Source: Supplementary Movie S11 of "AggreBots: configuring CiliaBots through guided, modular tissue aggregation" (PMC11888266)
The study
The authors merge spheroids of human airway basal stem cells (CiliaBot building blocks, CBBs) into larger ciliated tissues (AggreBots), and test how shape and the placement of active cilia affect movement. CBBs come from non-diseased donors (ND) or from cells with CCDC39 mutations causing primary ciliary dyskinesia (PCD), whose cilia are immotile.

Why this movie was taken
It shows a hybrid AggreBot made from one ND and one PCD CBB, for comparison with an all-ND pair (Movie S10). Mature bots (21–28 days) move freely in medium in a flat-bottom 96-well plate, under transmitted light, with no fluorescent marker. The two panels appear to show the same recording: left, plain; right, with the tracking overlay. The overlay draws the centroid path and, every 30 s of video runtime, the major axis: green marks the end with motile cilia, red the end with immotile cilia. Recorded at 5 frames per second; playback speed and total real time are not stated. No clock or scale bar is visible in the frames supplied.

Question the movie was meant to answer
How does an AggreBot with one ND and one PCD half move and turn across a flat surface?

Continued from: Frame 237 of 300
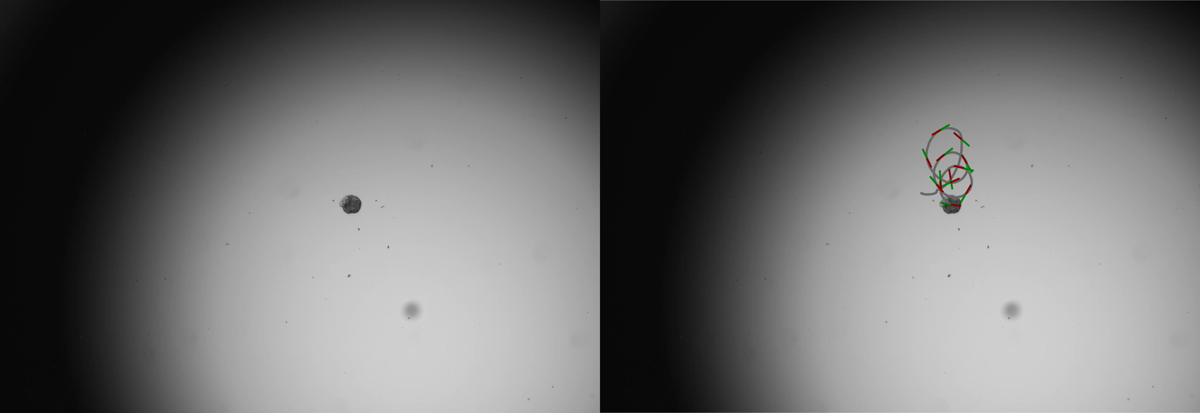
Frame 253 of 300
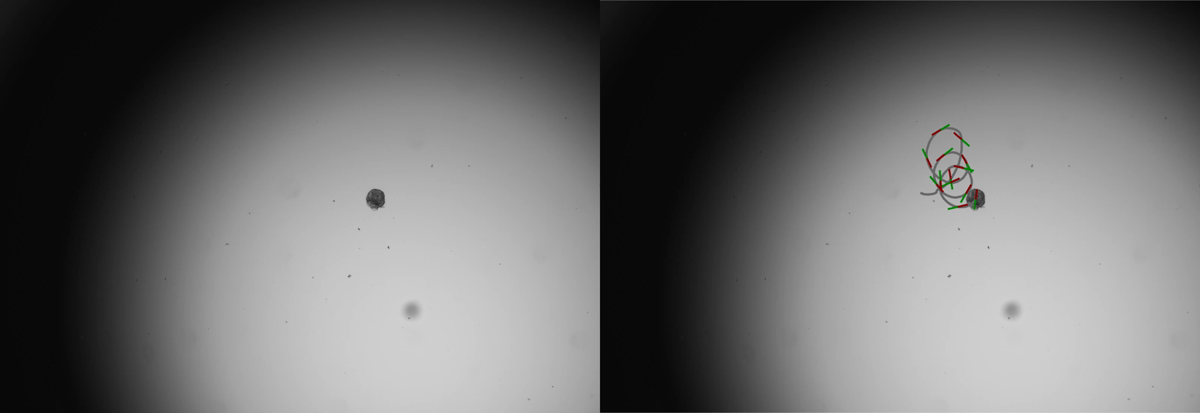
The ND cilia keep circling the AggreBot counterclockwise, now carrying it farther outside its earlier loops before the path begins to bend back. The tissue covers about 1.3 body diameters while its heading turns by roughly 85°. Speed falls by about 15% toward the end, repeating the slowing seen at this heading on both earlier circuits.

The lobed bump trails throughout and shrinks as the bot slows. The body turns slightly more than the path, and the PCD end goes from just over 20° to about 30° inside the curve. This small cycle in offset recurs with heading, so a steady outside push on a constantly turning swimmer could produce it, as could a slight heading-dependent tilt; altered beating remains possible.

The leading PCD side runs onto a small particle at about frames 247–249, and the particle does not come out again by the end of the interval. A neighbouring pair of specks stays in place as the flank reaches it. The single particle is probably under the tissue or stuck to it. That it was not pushed away ahead of the bot fits little outward flow at the PCD end, but particles beside the ND end also stay still, so this cannot distinguish the halves.

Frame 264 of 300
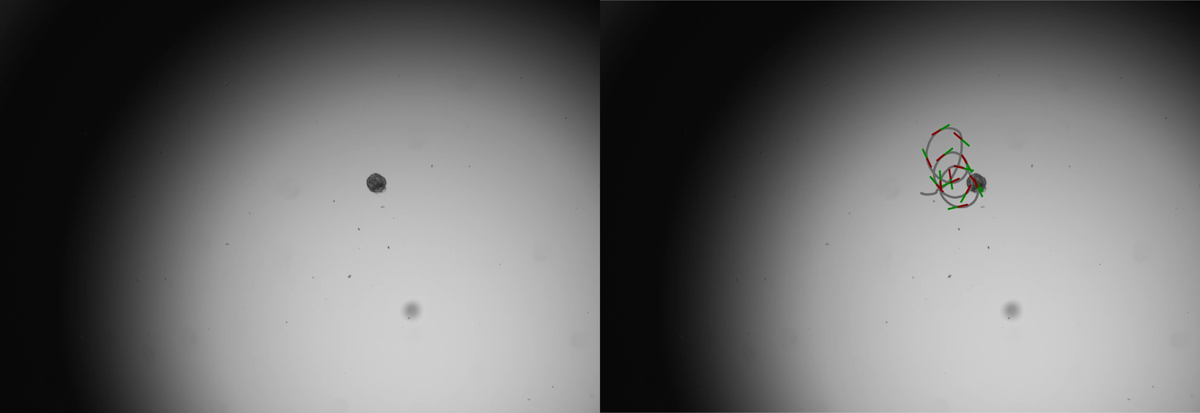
The ND cilia keep pushing the AggreBot from behind, turning it back inward from the outermost point of its excursion, along the far side of another counterclockwise circuit. The tissue covers about 0.8 body diameter while its heading turns by roughly 55–60°, a tighter curve than over the last two stretches. Average speed is about 15% lower than before. The same slow, tight phase came at this heading on the two earlier circuits, so it need not mean that the cilia are tiring.

The bump trails at the motile end and is now small in profile, as it was at the matching points before. The PCD end moves from about 30° to about 20° inside the curve. A weak opposing current or slope, or a tilt that depends on heading, would account for the lower speed; weaker beating cannot be excluded.

A pair of specks at the ND end is left behind and stays put as the tissue departs. The pair lay there before the bot arrived, so it was not shed. The single particle that the PCD side ran onto does not reappear on the floor, so it has probably been picked up by the tissue.

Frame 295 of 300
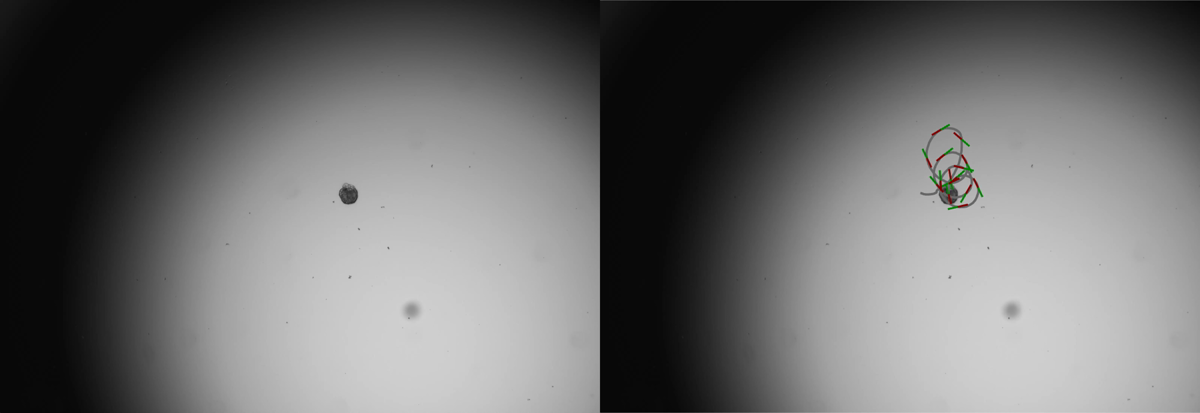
The ND cilia turn the AggreBot counterclockwise over the top of its circuit and back across the inside of its earlier loops. The tissue covers about two body diameters without a pause while heading and body axis both turn by about 150°. Speed reaches its low point for this circuit early in the arc, then rises by about 15%, so the slowing has not developed into a progressive loss of ciliary drive.

The pale bump trails at the motile end, and the PCD end leads about 12–20° inside the curve, so body and path still turn together. As on earlier circuits, the bump grows while the bot speeds up and the curve opens. The surface pattern also looks the same at matching headings from circuit to circuit. Any tilt therefore repeats with heading; it does not wander, and lighting from one side may add to the effect. Changed beating remains possible.

Near the end of the movie, repeated turning in one sense has kept the bot close to where it began. One ciliated half can sustain propulsion here, but it produces drifting circles, probably from off-centre or misaligned thrust.

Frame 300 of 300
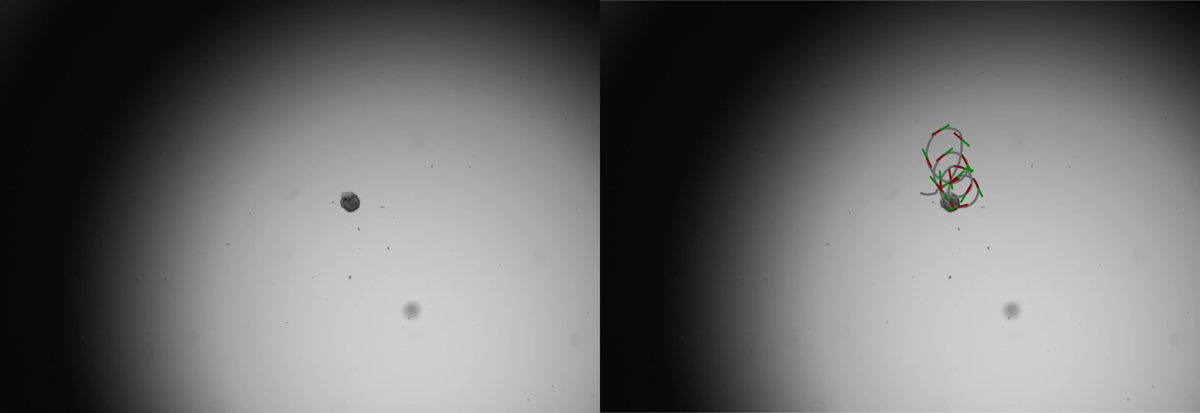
The ND cilia are still driving the AggreBot as the movie ends, pushing it about 0.4 body diameter in fairly even steps. Speed continues to rise toward the fast phase of the circuit. The heading and body axis bend counterclockwise by about 15°, and the pale bump stays prominent at the trailing, motile end. The PCD end still leads, angled toward the inside of the curve. A particle close beside the tissue stays put, so any ciliary flow there is weak, or the particle adheres to the floor.

Across the movie, one active half sustains propulsion but turns the bot persistently one way, through nearly four revolutions. Off-centre or misaligned cilia on the ND half probably explain this, with PCD drag and floor contact possibly contributing. The loops step steadily in one direction, and a few faint, probably suspended specks drift roughly the same way, so a weak current may explain the drift better than varying cilia; a sloping floor could also act. One bot cannot show that the immotile half causes the circling. The all-ND pair filmed in the same study (Movie S10) circles counterclockwise too, in wider loops.

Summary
This AggreBot swims by ciliary force. Multiciliated cells on the ND half should push against the medium and nearby floor, while the PCD half, lacking normal CCDC39, should mainly add drag. Beating is not resolved here, so it is inferred from movement. In the study's companion movies, a comparable embedded ND/PCD pair (S7) shows motion along only about half of its rim, and an all-PCD UniBot (S6) does not move. No clock is visible, so times are frame numbers.

The bot began with a pale bump trailing at its motile end. Between frames 12 and 13 the bump vanished from the outline, and until about frame 40 the bot swam faster and straighter, with the PCD end about 45° inside the direction of travel. At 40–50 the bump re-emerged, speed fell by about 40% and the path turned sharply, beginning a wide U-turn. The bot closed its first loop by about frame 109. Smaller, overlapping counterclockwise loops followed, one every 70–75 frames. Heading turned about 3.8 revolutions, always in the same sense, without a visible stop. From frame 50 the PCD end led, angled about 10–30° inside the curve. The loops drifted, but the bot ended only about 1.4 body diameters from its start. An off-centre or misaligned ciliary field probably supplied both thrust and torque.

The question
This ND/PCD AggreBot moves continuously but circles persistently counterclockwise, in loops about 1.5–2.5 body diameters across. After the early oblique phase the ND end trails, and the tissue rotates along with its path. The pale bump independently confirms rotation. Speed cycles by about 15% either side of its mean once per turn, fastest and straightest along one direction across the well (near frames 80–90, 160–170 and 230–240) and slowest and tightest in the opposite part of the turn (near 120–130, 193–205 and 270–280).

The movie shows clearly how this bot moves, but answers the general question only partly. The all-ND pair in S10 also circles counterclockwise, turning about half as much per body diameter travelled, so circling does not require an immotile half. The tighter turning here fits one-sided drive, but single bots of each kind cannot establish that. End identity comes from the overlay, and absolute speed cannot be given. Replicate hybrids and all-ND pairs are needed.

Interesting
1. Turning handedness never reverses, and the all-ND pair (S10) and another hybrid (S13) also turn counterclockwise. In Anthrobots, circling bots have preliminary evidence of more cilia asymmetry across the movement axis [PMC10811512], so ciliary misalignment fixed during maturation could be the cause here, or a shape asymmetry. I am confident of the handedness in these three bots, but not its cause. More replicates, turning each bot over, and mapping cilia with acetylated tubulin staining plus high-speed imaging would test this.

2. The bot seems to have two postures. With the bump hidden (13–40) it is faster and turns about half as fast as with the bump out. The abrupt switches make tipping, which re-aims fixed ciliary patches, the simplest explanation; confidence is moderate. Side-view imaging with simultaneous beat-frequency measurement could separate tilt from altered beating.

3. In later loops, speed, curvature and bump profile all repeat with heading, and the bump is most prominent when the path is straightest. The loops step in one direction at roughly an eighth of the swimming speed, and a few faint moving specks drift roughly the same way. A weak current added to constant circling could explain both the speed cycle and the drift; a sloping floor is an alternative, and one-sided lighting may affect the bump's look. Confidence is moderate. Rotating the plate, or adding tracer beads, would test this.

4. Particles beside the bot usually stay still, but one was shifted each of two times the bot passed over it (159–167 and 227–233), and another vanished under the leading side at about 247–249 and did not reappear. The bot probably moves and picks up material by contact or very local flow. Confidence is moderate for the events and low for the mechanism; bead tracking comparing ND and PCD surfaces would test it.

